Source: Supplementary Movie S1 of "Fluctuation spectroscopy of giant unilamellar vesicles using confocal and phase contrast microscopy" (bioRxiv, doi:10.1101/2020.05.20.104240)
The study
The authors image the same giant unilamellar vesicles (GUVs; cell-free, single-bilayer synthetic lipid vesicles) by phase contrast and by confocal microscopy. From time series of the vesicle outline in the equatorial plane they estimate membrane bending rigidity and tension, and they ask whether the imaging method affects the values.

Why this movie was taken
It is the phase contrast recording of the example vesicle in Figure 1; Movie S2 is the confocal recording of the same vesicle. The GUV was electroformed from DOPC with 0.2 mol% of the fluorescent lipid TR-DHPE, in 20 mM sucrose, then diluted in 22 mM glucose. This is transmitted light, so grey levels do not report the dye. Single panel, 40x/NA 0.6 objective. The vesicle radius is 29.6 µm; no scale bar or clock is printed. The caption calls it real-time; the methods give 60 frames per second for phase contrast recording, but many file frames are repeats, so the interval per file frame is uncertain.

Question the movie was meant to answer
How does the vesicle outline in the focal plane behave over time, as seen by phase contrast?

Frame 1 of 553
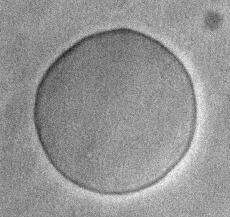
The object is a single closed DOPC bilayer, a fluid sheet about 4–5 nm thick that separates a sucrose lumen from glucose outside. It has no cytoskeleton, proteins or energy supply, so any undulation of the membrane should come from thermal collisions with water, resisted by bending rigidity and tension and damped by the fluid on both sides. Tension mainly limits the long-wavelength undulations and bending rigidity the shorter ones, which is why the amplitude of each mode in the equatorial outline can yield both quantities. The slightly more concentrated glucose should have drawn some water out, leaving more membrane area than a sphere of that volume needs. The sugars' different refractive indices create the dark rim and bright halo, so the contour reports the lumen boundary rather than dye.

At this moment the vesicle is intact and nearly round, but not a perfect circle: its outline has a blunt corner with flatter stretches on either side, and another gentle bend farther around. This fits a slack, low-tension membrane caught in mid-undulation, though one frame cannot distinguish a passing fluctuation from a fixed deformation. The lumen looks uniform, with no resolved buds, tubes or internal vesicles, so most spare area is probably stored in undulations, including ones too small to resolve.

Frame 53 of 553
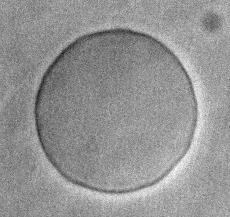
The membrane is exchanging one shallow undulation for another, which settles the question left open at the start: the blunt corner was a passing fluctuation, not a fixed deformation. That corner had gone within about a dozen frames, leaving a smooth arc. The longest-lived undulation was on the lower right, beside the gentle bend seen at the start: the bilayer there flattened between two corners, at times bending slightly inward, and it has only begun to ease at the end of the interval. The upper-left shoulder flattened between two bends, rounded out and then partly flattened again. The bottom also flattened late and briefly bent inward before it filled out.

These undulations rise and fade at different places with no common direction of travel, as expected if several thermally driven modes superpose with changing amplitudes. Bending and tension pull each bump back, while viscous drag from the water should make the return gradual. The vesicle's overall size is essentially unchanged, so spare area is probably being redistributed among modes at nearly constant volume. The uncertain frame interval prevents assigning relaxation times, but the continued visible undulation supports a low-tension membrane.

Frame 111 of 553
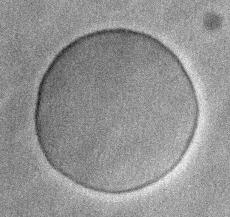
The membrane keeps fluctuating about the same nearly spherical mean shape, with no sign that its spare area is being used up. The long-lived lower-right facet filled out early in the interval. The upper-right flank then flattened below a blunt corner, and both softened; a shallower flattening beside the bottom followed and faded.

The most persistent feature is a bend on the lower-left flank. It faded early, re-formed about 7 µm farther up the flank and has lasted some thirty frames, sharpening at the end above a facet about 15 µm long. Late in the interval the left flank above it also flattened, and for a few frames it bent slightly inward.

A bend that returns to the same flank might suggest a weak spot or tether, but it faded in between and came back elsewhere along the membrane, so chance recurrence of thermal modes is likelier. Its persistence is plausible too: broad undulations generally relax more slowly because they move more water against a weaker restoring force. The outline is also only a slice, so some changes may reflect undulations passing through the focal plane. Overall size stays constant and no bud forms, consistent with steady volume and low tension.

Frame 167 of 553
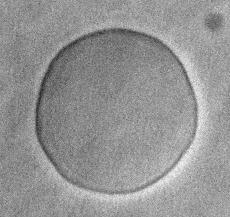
The bilayer has gathered its strongest deformation on the left flank, and the features around it argue against one fixed weak spot or tether. The old lower-left bend and the facet beneath it faded first. The left flank then flattened over about 15 µm and sat roughly 1 µm inside the mean circle midway through the interval, above a corner that has lasted about thirty frames and has now begun to soften. A second corner has since formed nearer the bottom, about 20 µm away, and the two bracket a new facet. Because the earlier bend dissolved before these appeared on either side of it, this looks more like changing mode amplitudes than one dent sliding along the membrane or a rigid shape rotating.

Elsewhere, the top dipped slightly for a few frames and recovered. An upper-right corner formed above a flank that flattened, briefly bent inward and has stayed flat since. Several shallow bends together give a slightly polygonal outline, as expected when short-wavelength modes, resisted mainly by bending rigidity, ride on broader ones. Overall size is steady, so volume and spare area are probably unchanged.

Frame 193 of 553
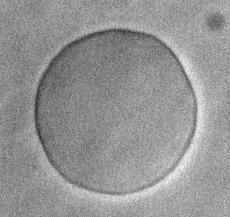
The spare membrane is still moving among thermal modes, and this interval shows fine and broad undulations persisting for different lengths of time. Partway through, the right side formed a small, sharp kink as the flank just above it bent inward. That inward bend lasted only a few frames, whereas the broader flattening of the flank, below a blunt upper-right corner, has lasted the whole interval. This agrees with membrane theory, in which bending makes short-wavelength modes relax much faster, though one event is only suggestive and the kink could instead have moved out of the focal plane.

On the lower left, the upper of the two corners has faded while the one nearer the bottom has held, so the facet between them has lost its sharp upper end. The upper-left shoulder flattened, bulged and has flattened again, but only weakly. The blunt corner low on the right has meanwhile softened. The brief inward bend supports low tension, since strong tension would suppress such excursions. Vesicle size is unchanged, so volume is probably steady.

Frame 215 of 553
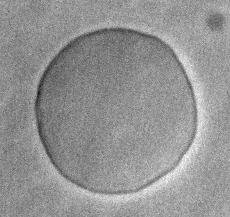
The bilayer has added a strong undulation on the lower right while keeping the bend on the upper right, again without a change in overall size. The upper-left flattening first moved or re-formed lower on the shoulder, then rounded out; a flattening returned there late in the interval and has since eased. The lower right carried a corner toward the right flank, and the membrane below it gradually flattened. In the last few frames it broke into two adjoining facets, each roughly 13–15 µm long, separated by a blunt corner.

Such short spacings, about a twelfth of the circumference, point to higher-order modes whose amplitude is probably limited mainly by bending rigidity. The quick appearance of the corner fits the faster relaxation expected of such modes, although undulations crossing the focal plane could contribute. The upper-right corner softened and returned, now with a slight dip beside it, and the flank below it has stayed flattened throughout. That small excursion, with steady diameter, again supports low tension and unchanged volume.

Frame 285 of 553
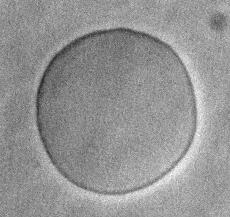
The membrane deepened its lower-right undulation before losing it, while the whole outline became more elongated. The corner between the two lower-right facets softened, but the main facet stayed, and about twenty frames into the interval the bilayer there bent clearly inward, beside a renewed corner. This is among the clearest inversions of curvature so far. The dent then eased to a facet, flattened once more and finally became a nearly smooth arc. Growth before decay suggests that the mode amplitudes fluctuate rather than simply dying away after one disturbance.

On the upper right, the small dip disappeared and the bend rounded out. A sharper corner then formed above a flattened stretch about 15 µm long, which at times bent slightly inward, and it lasted some forty frames before softening. A blunt corner at the top appeared and now adjoins a flatter upper-left shoulder.

The outline became about 4% taller than wide before easing to about 3%. Its mean radius has hardly changed, so a broad elliptical mode probably grew at nearly constant volume. Such slow modes must be sampled many times before time-averaged amplitudes can yield rigidity and tension; a single outline could not give them.

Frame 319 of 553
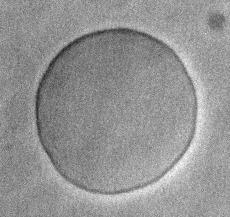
The membrane has spent this interval weakening and rebuilding bends in several places, ending with its flattest stretch on the lower left. The upper-right bend first softened, then sharpened again above a flank that bent slightly inward for a few frames, and both have since eased. The lower right flattened only weakly: the flattening faded, returned and shifted about 8 µm up toward the right flank within some ten frames, and now leaves shallow flat stretches on either side of a slight bend. This brief travel needs no driven wave, because adjacent bends are sums of several modes with changing amplitudes.

On the lower left, a bend near the bottom came and went, and the flank now holds a facet about 15 µm long ending in a blunt corner. No corner leaves a lasting crease, as expected of a fluid bilayer: its lipids flow in the plane, so it has no shear elasticity to remember a shape. The vesicle remains about 3% taller than wide, with unchanged mean radius, so the broad elliptical mode is relaxing slowly while finer ones turn over. Steady size still argues for unchanged volume and low tension.

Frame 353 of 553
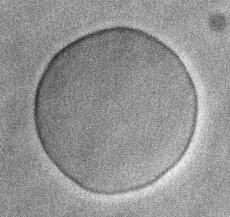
The membrane has moved its strongest outward bend to the top, still without settling into one shape. First, the right flank above the lower-right flattening formed a sharp kink, which had gone within about ten frames as the flank rounded out. This second brief kink supports the earlier inference that fine modes relax quickly, although motion through the focal plane remains possible. The upper-left shoulder then flattened and the top rose into a blunt corner, both lasting over the later samples.

The lower-left facet softened, and the bilayer now holds a flatter stretch nearer the bottom that ends in a new corner; a flattening with a slight dip has also returned at the lower right.

The top and left edges sit about 0.4 µm farther out while the right and bottom edges have barely moved, so bends are pushing the outline out locally while its mean radius stays the same. At little more than 1% of the radius, this is a plausible thermal excursion for a bilayer with rigidity near 20 kT, typical of DOPC, and low tension, with no swelling required.

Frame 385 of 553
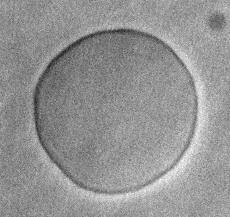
The membrane has pulled back its outward bulge at the top, which supports reading it as a thermal excursion rather than swelling. The top edge now sits about 0.6 µm farther in while the sides and bottom have hardly moved. The outline, about 2.4% taller than wide at the start, is now only about 1% taller, so the elongation has probably shrunk, with shorter undulations still riding on it.

Those shorter ones kept turning over. The upper-left shoulder flattened, dipping slightly beside the top, then filled out; it has flattened again more weakly. A corner formed at the lower end of this shoulder and shifted about 9 µm down the left flank, where it is now distinct. Meanwhile, the upper-right flank flattened and dipped above a corner, which softened over the next samples into a smooth arc. The lower-right dip filled out, and flattening later returned there. The lower-left facet persisted through nearly the whole interval, ending near the bottom in a corner that softened and re-formed, but its earlier disappearances still argue against a fixed defect.

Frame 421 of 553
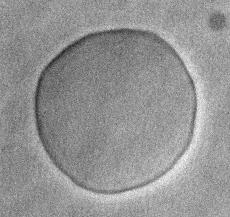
The bilayer has gathered its visible undulation into several strong bends at once, so the outline is now more polygonal than at the start of the interval. On the upper right, a corner formed above a flattened flank and has kept sharpening. On the lower right, another corner appeared and strengthened, with flat stretches on both sides. Between it and a blunt corner near the bottom, the membrane flattened and briefly bent inward. The upper-left shoulder turned over faster: it flattened and filled out more than once, and now holds a long facet reaching a corner on the left flank. Lower on that flank, a bend sharpened below a briefly flattened stretch and relaxed into a smooth arc.

The four main bends sit roughly a quarter of the circumference apart, and the fourth-order mode has reached about 0.4 µm, roughly two to three times its usual fluctuation; shorter modes add the inward bends between the corners. The extra area could come from other modes, including unresolved or out-of-plane ones, without lipid stretching. Height is nearly unchanged and width is only about 0.6 µm smaller, within earlier excursions, so volume loss need not be invoked.

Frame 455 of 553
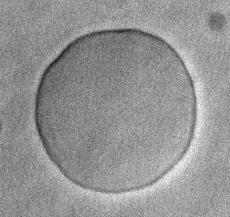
The bilayer has bent inward on its upper-left shoulder as the strong corners elsewhere have faded. The old facet there rounded out, flattened beside a corner on the left flank and partly eased. Over the last several frames it flickered into a shallow dip about 12 µm across, flanked by two outward bends. It is as clear an inversion as several seen earlier on other flanks, and again shallow. A single mode this short should be weak in a DOPC bilayer, so the dip probably reflects several modes briefly adding in phase. Little area is needed, but high tension would oppose such an inversion.

Elsewhere, the upper-right corner weakened, re-formed and weakened again, now leaving a gentle bend. The corner near the bottom, at the end of a long lower-left facet, stayed sharp for about twenty frames before relaxing, and the lower-right corner faded slowly over the whole interval. These broader bends outlasted the fine dip, as expected. The lower-left flank now has a smaller dent, and a slight dip has returned at the top. Height and width are only about 0.1–0.3 µm smaller, so the vesicle still appears stationary overall, with no evidence of volume loss.

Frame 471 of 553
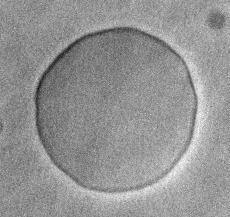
The membrane has moved its strongest bending to the upper right, and there the undulation grew in steps instead of appearing all at once. A small dent beside the top came and went first; the smooth arc then gained a corner, which sharpened over the next samples while a second bend formed on the right flank. The bilayer now holds two adjoining facets there, about 20 and 16 µm long. In thermal equilibrium, fluctuations build up on average as gradually as they decay, so this growth needs no applied force, although one event cannot prove it.

By contrast, the inward curvature on the upper-left shoulder and lower-left flank had gone within a few frames, as expected for short-lived overlaps of fine modes. The upper-left shoulder formed a corner, rounded, and flattened into a facet about 24 µm long; a long lower-left facet again ends in a corner near the bottom. The top sits about 0.5 µm farther out with width nearly unchanged, again favouring shape change over swelling.

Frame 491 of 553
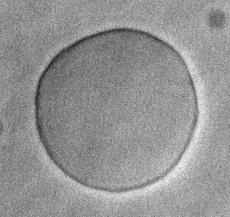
The bilayer has started to soften its strongest bend: the upper-right corner eased, sharpened again for several samples, and is now gentler but still present. On the upper-left shoulder, the flattening moved about 10 µm toward the top. The lower part of the old facet filled out while the flat stretch re-formed higher, where the membrane is now nearly flat and beginning to bend inward. The upper-right corner and the bend on the left flank stayed in place during this shift, so rotation of the whole vesicle is an unlikely cause. Independent modes changing amplitude and phase can make a feature seem to travel for a while, without flow or a driven wave.

The corner near the bottom faded early. A bend appeared late on the lower-left flank and had gone by the next sample, while a flatter stretch about 18 µm long now lies below a bend on the right flank. The top and bottom edges have each moved in by about 0.3 µm while the width has grown by about 0.4 µm, leaving the outline almost as wide as tall. This exchange of height for width is what a broad elliptical mode produces at constant volume.

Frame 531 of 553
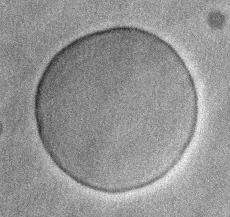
The bilayer has let inward bends on both shoulders grow, then relax, leaving one of the rounder outlines of recent samples. The upper-left shoulder first dipped further inward beside a firmer corner, then straightened into a facet about 20 µm long reaching a blunt bend at the top. As it did so, its flattest part shifted more than 10 µm along the membrane toward the top, where only a slight flattening remains. This is the longest apparent travel so far, but it involved one flank only, so modes changing phase relative to one another still explain it better than flow or rotation.

On the upper right, the corner sharpened again early in the interval while the flank below it bent inward about as clearly as the upper-left shoulder. The bend then appeared lower on the right flank before the whole side became smoother. A lower-right corner lasted through most of the interval, and one near the bottom came and went.

Rounder does not mean tenser: spare area has probably passed into out-of-plane or unresolved undulations. Height has grown by about 0.6 µm with width almost unchanged, another reversal of the broad mode. The mean radius is steady, so there is still no evidence of volume change.

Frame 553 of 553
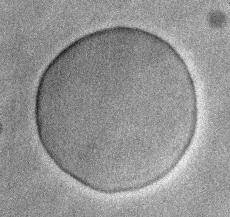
The bilayer has left its rounder shape and become faceted again, supporting the view that the roundness was a passing state rather than a loss of spare area. The upper-right arc changed first: it flattened between a blunt bend at the top and a corner farther down, held this for a few samples, then filled out. As it did so, the upper-left shoulder flattened, and it now forms a facet about 19 µm long with a bend on the left flank. The lower-left facet developed more gradually, persisting through most samples and ending in a sharper corner near the bottom, now about 18 µm long.

These overlapping rises and falls fit several thermal modes adding and cancelling. Height is unchanged and width about 0.4 µm smaller, within earlier excursions. The recording ends in mid-undulation, with no bud, crease or lasting drift in size: a vesicle that looks stationary on average, as fluctuation analysis requires, although the outline alone does not give rigidity or tension values.

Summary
The vesicle is a closed fluid bilayer of DOPC with no cytoskeleton or energy supply. Thermal collisions with water presumably drive its undulations, bending rigidity and tension oppose them, and viscous drag slows their return. Times are file frames because the real interval is uncertain. The blunt corner at the top at frame 1 was gone within about a dozen frames, while a lower-right facet lasted until about 53. Facets and bends then came and went around the outline: lower-left bend (78–120), left flank (138–160), upper-right bend above a flattened flank (much of 143–315), lower right, including an inward bend near 237, top (343–377), and four corners at once near 421. The upper-left shoulder curved inward near 455 and again near 497. After a rounder spell at 531, the bilayer ended faceted, with a corner near the bottom (553). Fine kinks and dips usually lasted only a few frames, broader bends tens of frames. Height and width each ranged over about 1.7 µm, often in opposite senses, but the mean radius stayed within 29.5–29.8 µm without a net trend, so volume was probably steady. No bud or lasting crease formed.

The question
The movie answers the question clearly in qualitative terms. The outline fluctuates continuously about a nearly spherical mean: bends, facets and slight inward dips appear, relax and recur, and although single features can shift 10 µm or so, there is no common direction of travel. Frame 1 shows the top corner, 193 the upper-right bend with a flattened flank, 237 the lower-right inward bend, 421 the four-cornered outline and 553 renewed faceting. Bulging and rounding are reversible (385, 531). Quantitatively the answer is partial. Tracking the outline gives fluctuation amplitudes falling from about 0.23 µm at mode 3 to 0.12 µm at mode 5 and 0.045 µm at mode 12. The standard quasi-spherical spectrum (PMC6744421) gives similar values for a rigidity of roughly 20–30 kT with bending taking over from tension near mode 7. This is only a rough consistency check, because blur and the short record are not corrected. In the confocal Movie S2 of the same vesicle, the visible low-order undulations are larger, by roughly two- to threefold. Two short records of slow modes cannot show whether that reflects the imaging method or a change in tension.

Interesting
1. The vesicle is on average about 2% taller than wide, ranging from about 4% near 266 to none near 498, and its mean long axis is tilted about 20° from vertical. Unequal image scaling alone would not tilt it. A slow elliptical mode is likeliest, since such modes may relax too slowly to average out here; a small static deformation is possible. Movie S2 is also elongated, by more, with a different tilt, though the two cameras may be mirrored. Confidence is high for the elongation and low for its cause. Record for longer and repeat with the camera rotated.

2. The bilayer repeatedly curves inward: left flank (106), right flank (177), lower right (237), upper left (455, 497) and upper right (501). Because the dents occur all round the vesicle, superposed thermal modes are likelier than one local lipid asymmetry or contact. The dips are clear but shallow. Test whether local curvature follows the distribution predicted from Gaussian modes, and use fast optical sectioning to see a dent in three dimensions.

3. Relaxation depends on wavelength: the outline's memory falls from roughly 50–100 frames for modes 2–5 to about 25 for modes 6–7, 10 for mode 12 and 6 for mode 16. Confidence in the ordering is high; the low-mode values are underestimates, because the record spans only a few relaxation times. Repeat with timestamped, short-exposure frames, then raise tension by mild hypotonic swelling: broad modes should shrink and speed up most.

